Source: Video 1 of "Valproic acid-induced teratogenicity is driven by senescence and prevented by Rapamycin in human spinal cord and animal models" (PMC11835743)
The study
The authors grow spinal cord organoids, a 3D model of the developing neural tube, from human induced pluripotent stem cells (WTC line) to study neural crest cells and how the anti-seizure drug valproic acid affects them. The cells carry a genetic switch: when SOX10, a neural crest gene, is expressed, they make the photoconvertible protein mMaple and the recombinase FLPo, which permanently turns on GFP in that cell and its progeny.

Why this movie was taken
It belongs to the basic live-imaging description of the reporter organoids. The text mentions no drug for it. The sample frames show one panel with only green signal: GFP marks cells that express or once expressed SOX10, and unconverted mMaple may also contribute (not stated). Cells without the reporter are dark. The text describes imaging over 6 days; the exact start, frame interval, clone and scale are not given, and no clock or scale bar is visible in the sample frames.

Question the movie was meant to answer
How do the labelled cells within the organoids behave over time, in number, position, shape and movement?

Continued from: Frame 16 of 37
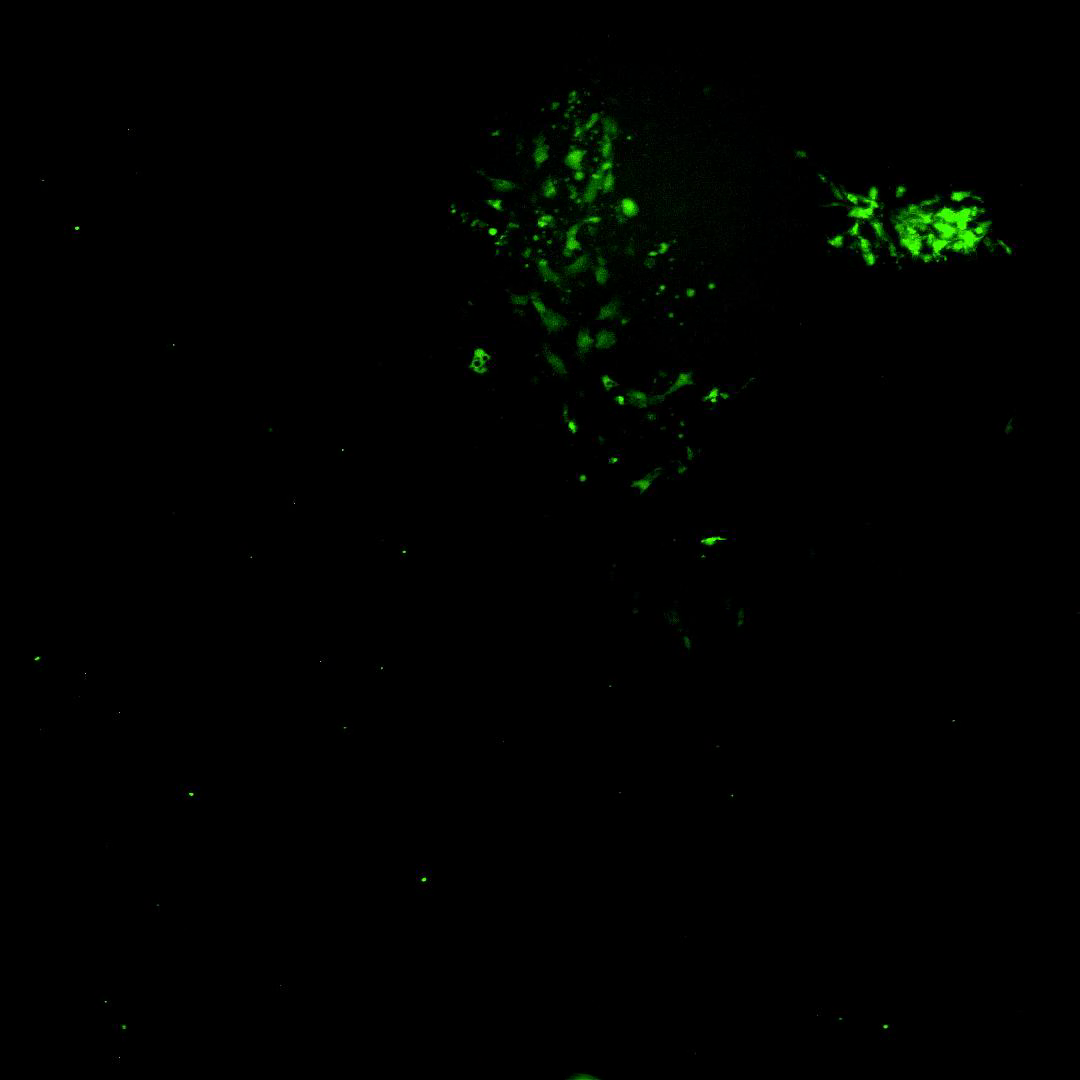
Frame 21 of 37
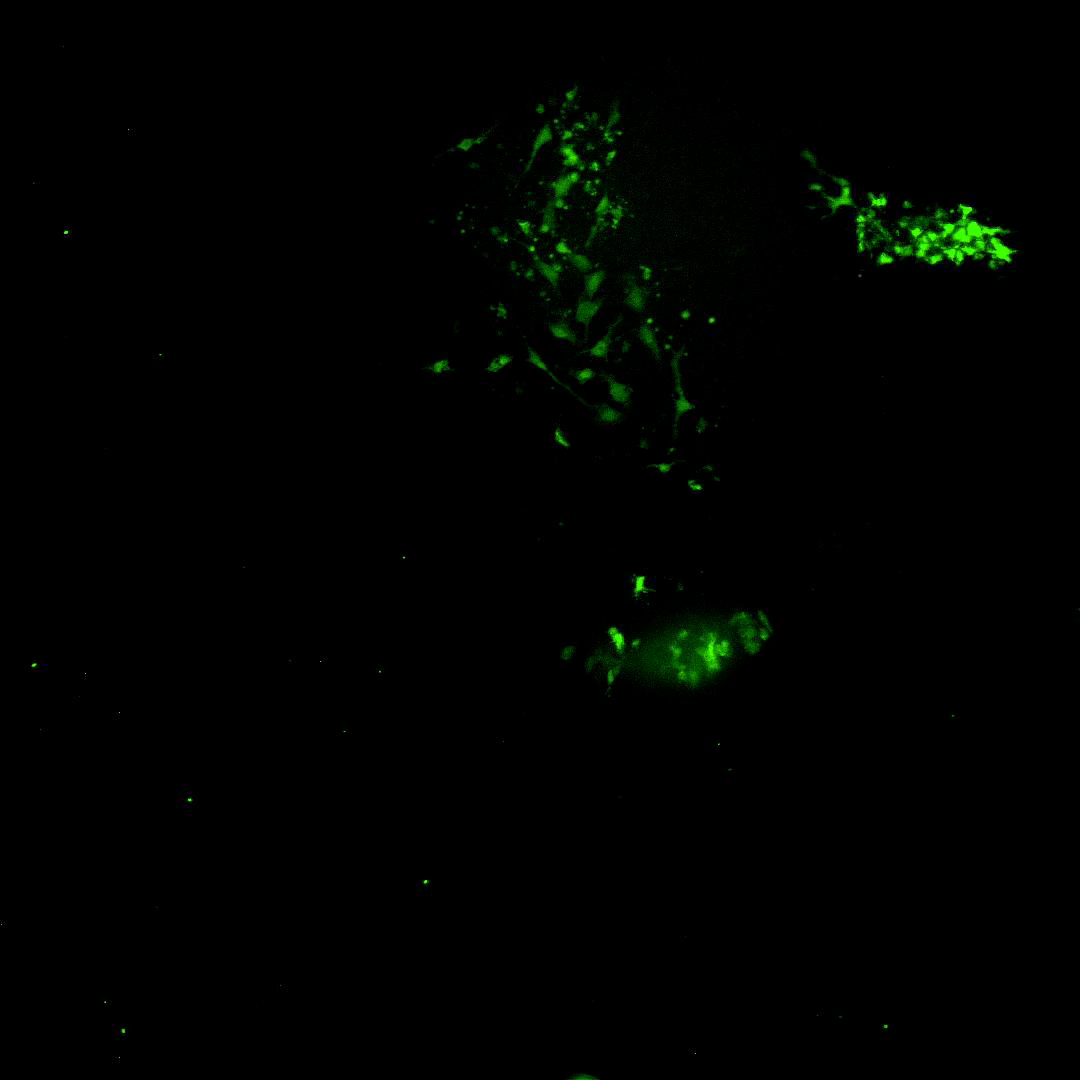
A third crest-lineage territory is appearing beyond the looser patch's tip, the first clear gain in labelled cells. The faint cells noted there brighten and become more numerous over successive frames, largely in place. Because an unresolved glow had marked this site earlier, labelled cells probably already lay deeper and are rising or crawling into focus; SOX10 activation and GFP build-up could add to them. In the companion red-channel movie of the same field, where the signal is probably photoconverted mMaple, looser-patch cells and the emigrant stay labelled but these cells do not by this stage. That argues against arrival from the looser patch. One edge cell becomes round and bright, then irregular; division is possible but unproven.

The lone emigrant resumes migration, alternately stretching and compacting as it travels to this territory's border; attraction is only a guess.

The lacy body separates into two cells, favouring transient contact over engulfment or degeneration. In the looser patch, spindle cells send out long processes, while a bright round cell disappears, leaving speckled bodies nearby, possibly another death. The compact patch lengthens and its core loosens, while branched cells extend from the end facing the other patch. The tethered body there is again joined to the patch by a visible process, so it behaves as an anchored protrusion or cell.

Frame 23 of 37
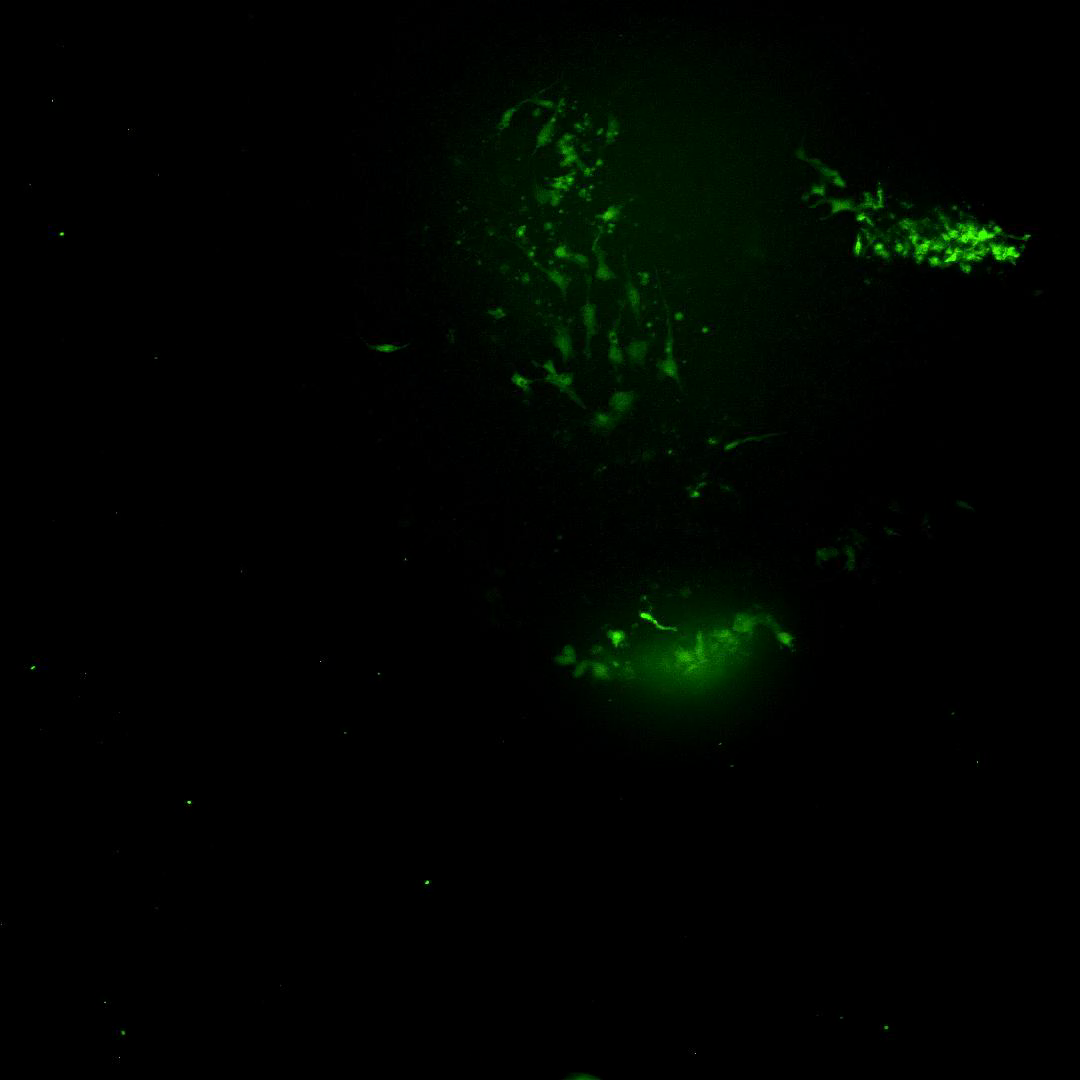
Crest-lineage cells are now dispersing actively, and each one picks its own direction. The lone emigrant goes from compact to star-shaped to a long, bent spindle as it crosses into the third territory's border. On the looser patch's outer side, one of two neighbouring cells crawls away as a bipolar spindle while the other moves inward. Contact inhibition, known in embryonic crest, could separate them, but so could independent wandering. Migration also reverses: a branched cell that stood apart at the patch's far end probably returns to its edge. At the tip, a cell slides sideways and lengthens, while many interior cells become spindles roughly parallel to the patch's long axis.

A faint fourth group appears between the third territory and the compact patch, first as a pair, then as several cells. The pair appears while most other cells look dimmer, so rising haze alone cannot explain it. New SOX10 activation or cells entering focus remain possible. The third territory spreads into an arc, with one edge cell reaching outward, as its deeper glow grows.

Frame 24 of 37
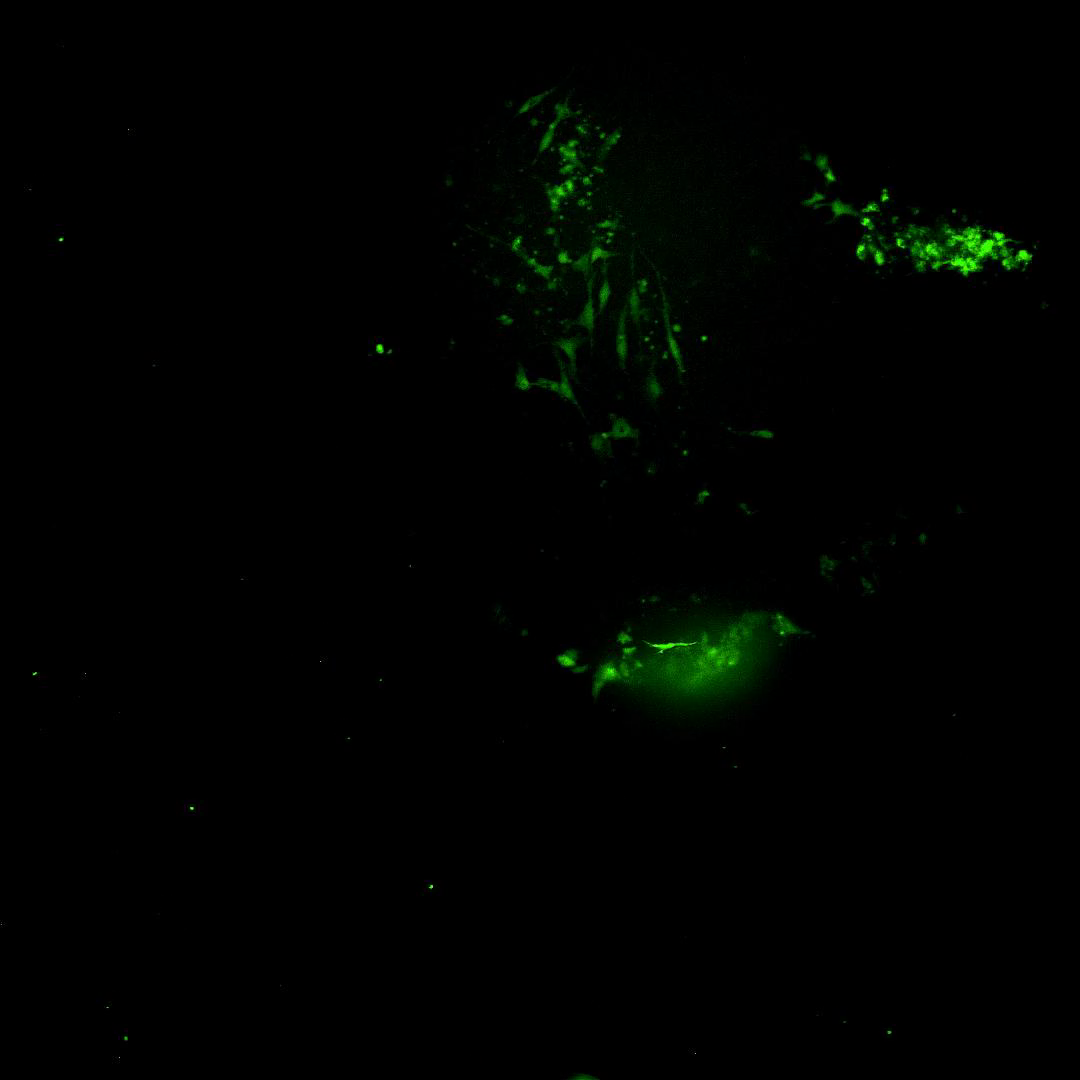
Crest-lineage cells continue to migrate individually, and the steps of their movement are clearer here. Between the looser patch and the fourth group, a cell that had stretched out a long process now has its body near that process's far end and a thin tail behind. It probably gripped ahead and pulled its body forward by actomyosin contraction. The lone emigrant straightens into a bipolar spindle with a short side branch and moves deeper into the third territory's outline, although overlap at another depth cannot be excluded.

The spindle that had left the looser patch's outer side stops and becomes a bright, round body with a tiny fragment beside it. This could be a pause, mitotic rounding or early death. Tip cells advance outward, while interior spindles narrow and lengthen in parallel, perhaps along shared matrix or cell tracks, with lower haze sharpening their outlines.

In the compact patch, cells become rounder and a branched outlier shortens. The fourth group persists without clear growth.

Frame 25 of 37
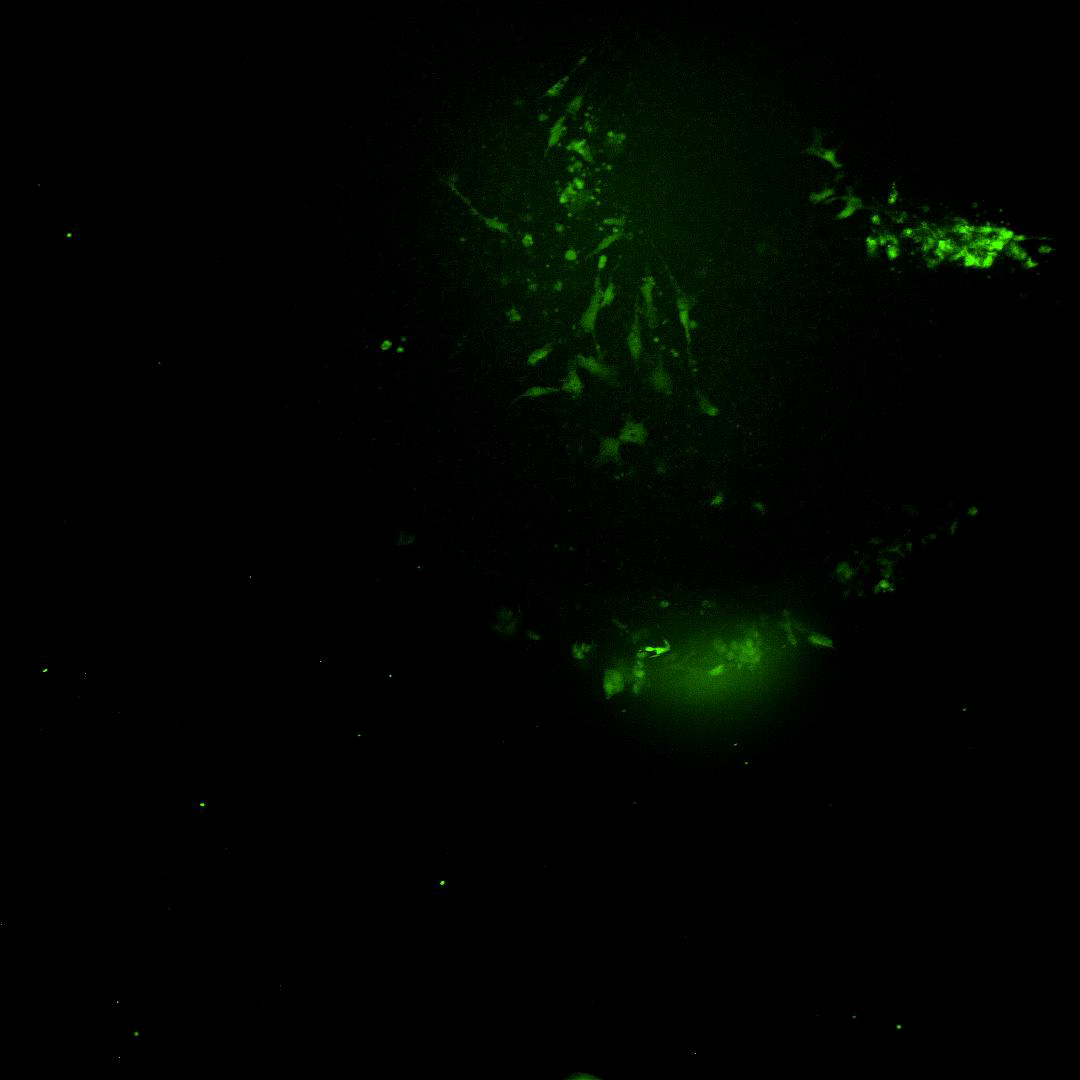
The crest-lineage cells keep migrating, but their movements are reversible, and one more cell is probably dying. The round body on the looser patch's outer side does not respread; it now lies beside two smaller bodies, which favours apoptosis over a pause or division. The lone emigrant contracts toward one end into a bright, forked body, losing some of its inward progress in the third territory.

The spindle that had pulled itself forward between the looser patch and fourth group is gone from its place. A tailed cell now lies nearer the patch, so it may have turned back; a different cell could also have emerged as the spindle left focus. On the patch's outer side, two cells that had been linked separate, and one bears a long outward process. A spindle at the far end advances. At the tip, two spread cells stay in contact and extend short processes away from each other.

The fourth group now forms a more continuous chain, and an edge cell of the third territory appears to step outward. Some brightening follows the increased haze, so new SOX10 activation remains unproven.

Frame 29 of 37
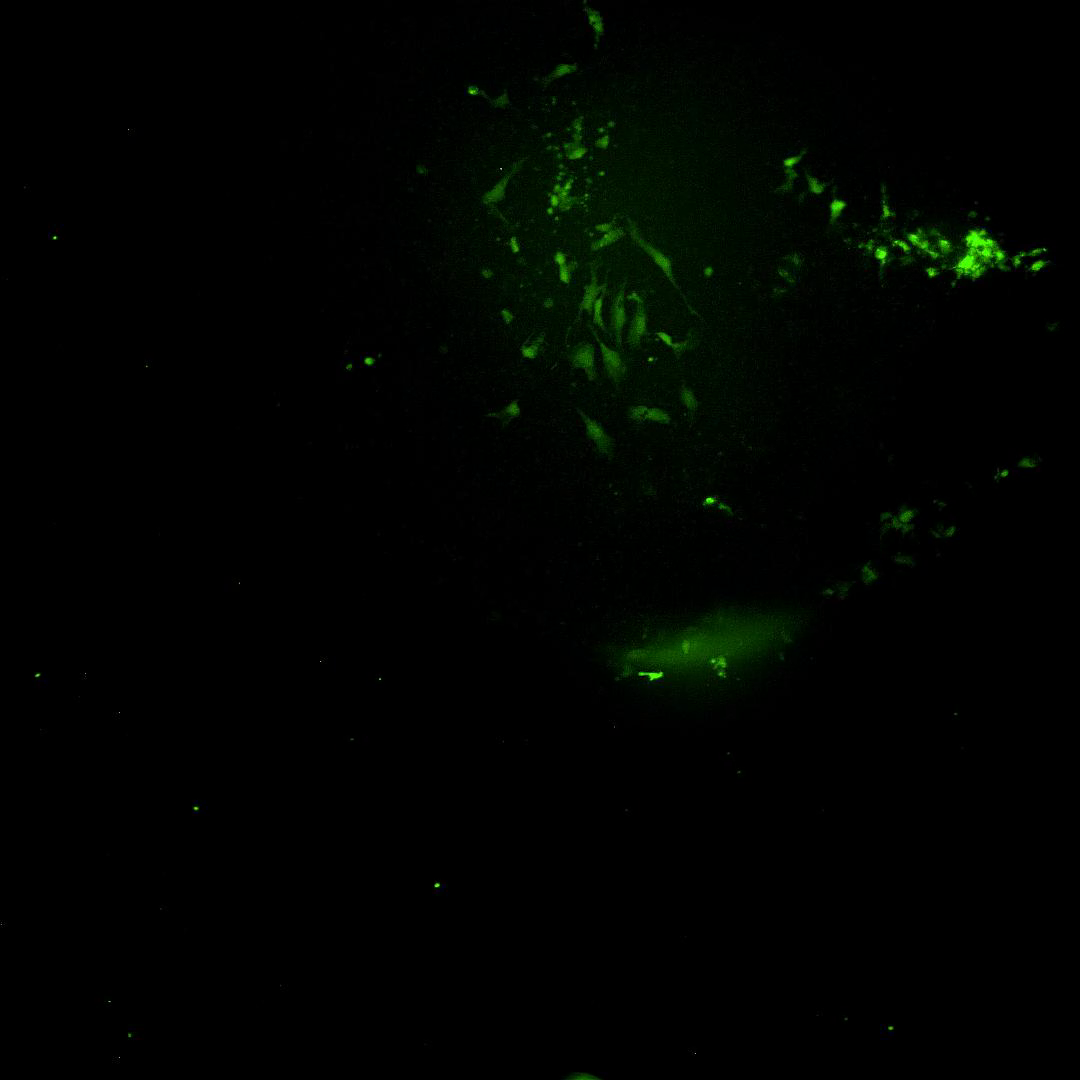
The crest-lineage population is dispersing outward, and one cell now gives the best hint of division so far. At the looser patch's tip, the two touching spread cells part. One of them pulls in its processes, becomes a small, bright sphere, stays round, then lengthens into a broad, two-lobed body. Its total GFP stays roughly constant while it rounds and lengthens again, so the brightening reflects a thicker body rather than new protein. That sequence fits mitosis, although respreading is possible without two clearly separate daughters.

At the patch's far end, spindles stretch and string out beyond it. The outer-side cell moves its body into its long process, then turns back inward. Two small isolated cells beyond the tip steadily converge until they touch. In the compact patch, cells crawl off the end facing the other patch while the core draws into a tight cluster.

The fourth group stretches into a longer chain toward the compact patch, by migration or by tissue movement. The third territory flattens and its edge cells disappear, probably because tissue deforms or leaves focus. The lone emigrant's travel slows almost to a stop, and it persists as a short bright spindle along that border. A faint group emerges between the two original patches, its origin unresolved.

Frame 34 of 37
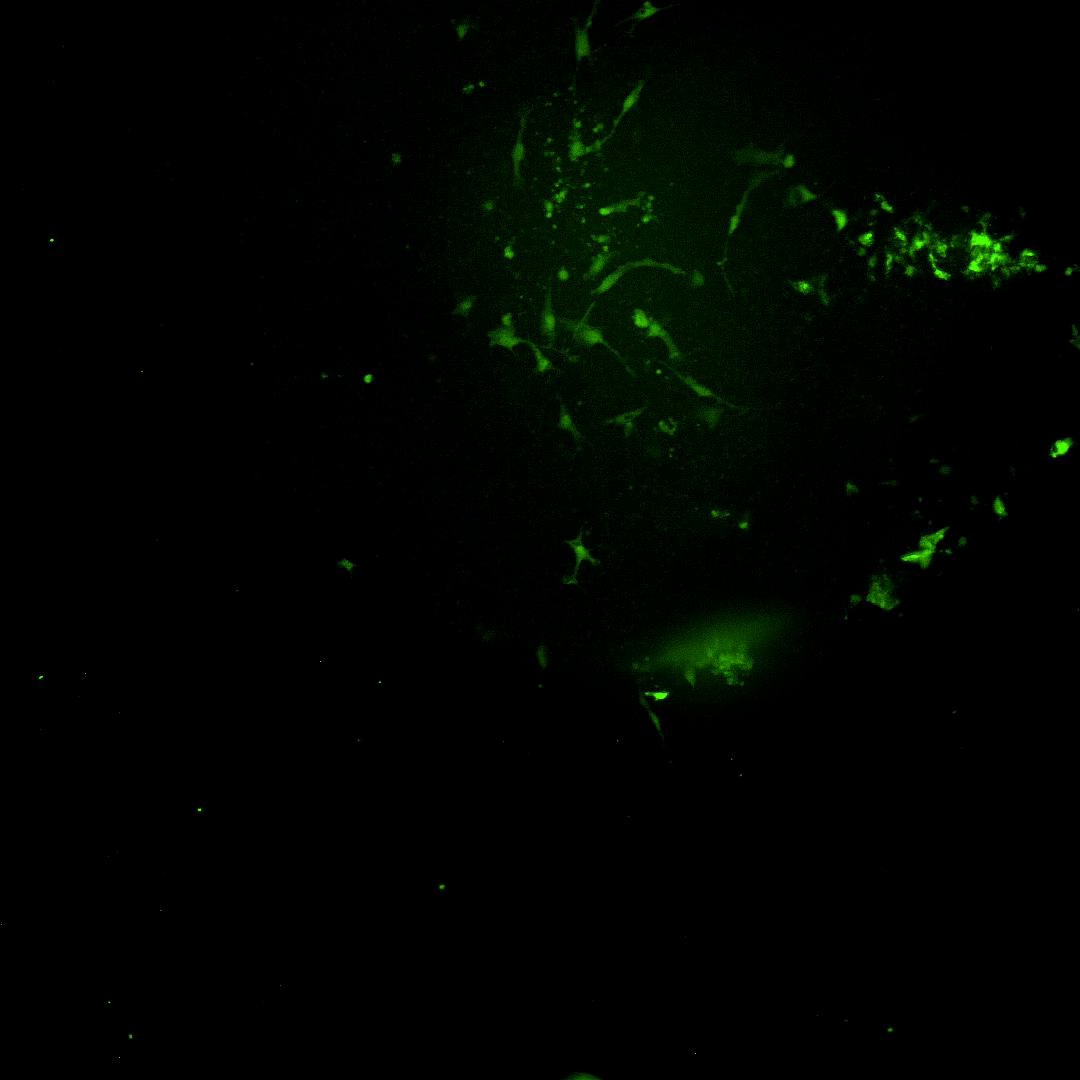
One crest-lineage cell has very probably divided. The two-lobed body at the looser patch's tip is replaced in the next frame by two separate bodies in the same place, each with about half of its GFP, as expected when a mother's cytoplasm is shared between daughters. Their fates differ. One is replaced a frame later by small bright bodies that persist, probably by dying, while the other keeps a ring shape with a dark centre, then elongates. The gain from this division is therefore probably cancelled.

Cells also leave the looser patch more freely, and those that remain lose their shared alignment. A tip cell joins its neighbours through thin processes, becomes a long-tailed spindle pointing outward, and finally stands alone as a multipolar star toward the third territory. It probably released its rear and began probing in several directions. Inside the patch, the parallel spindles become branched or curved and point in many directions, so any shared track did not hold them.

The gap between the original patches is filling. A branched cell moves in from the looser patch's side, and a long spindle then nearly spans to the compact patch, whose facing cells have spread.

The fourth group's cells look larger and brighter, and the third territory's edge gains a textured cluster; GFP accumulation, spreading or focus could contribute. An outward spindle appears beside the lone emigrant, which barely moves. The converging pair separates again, so its contact was transient.

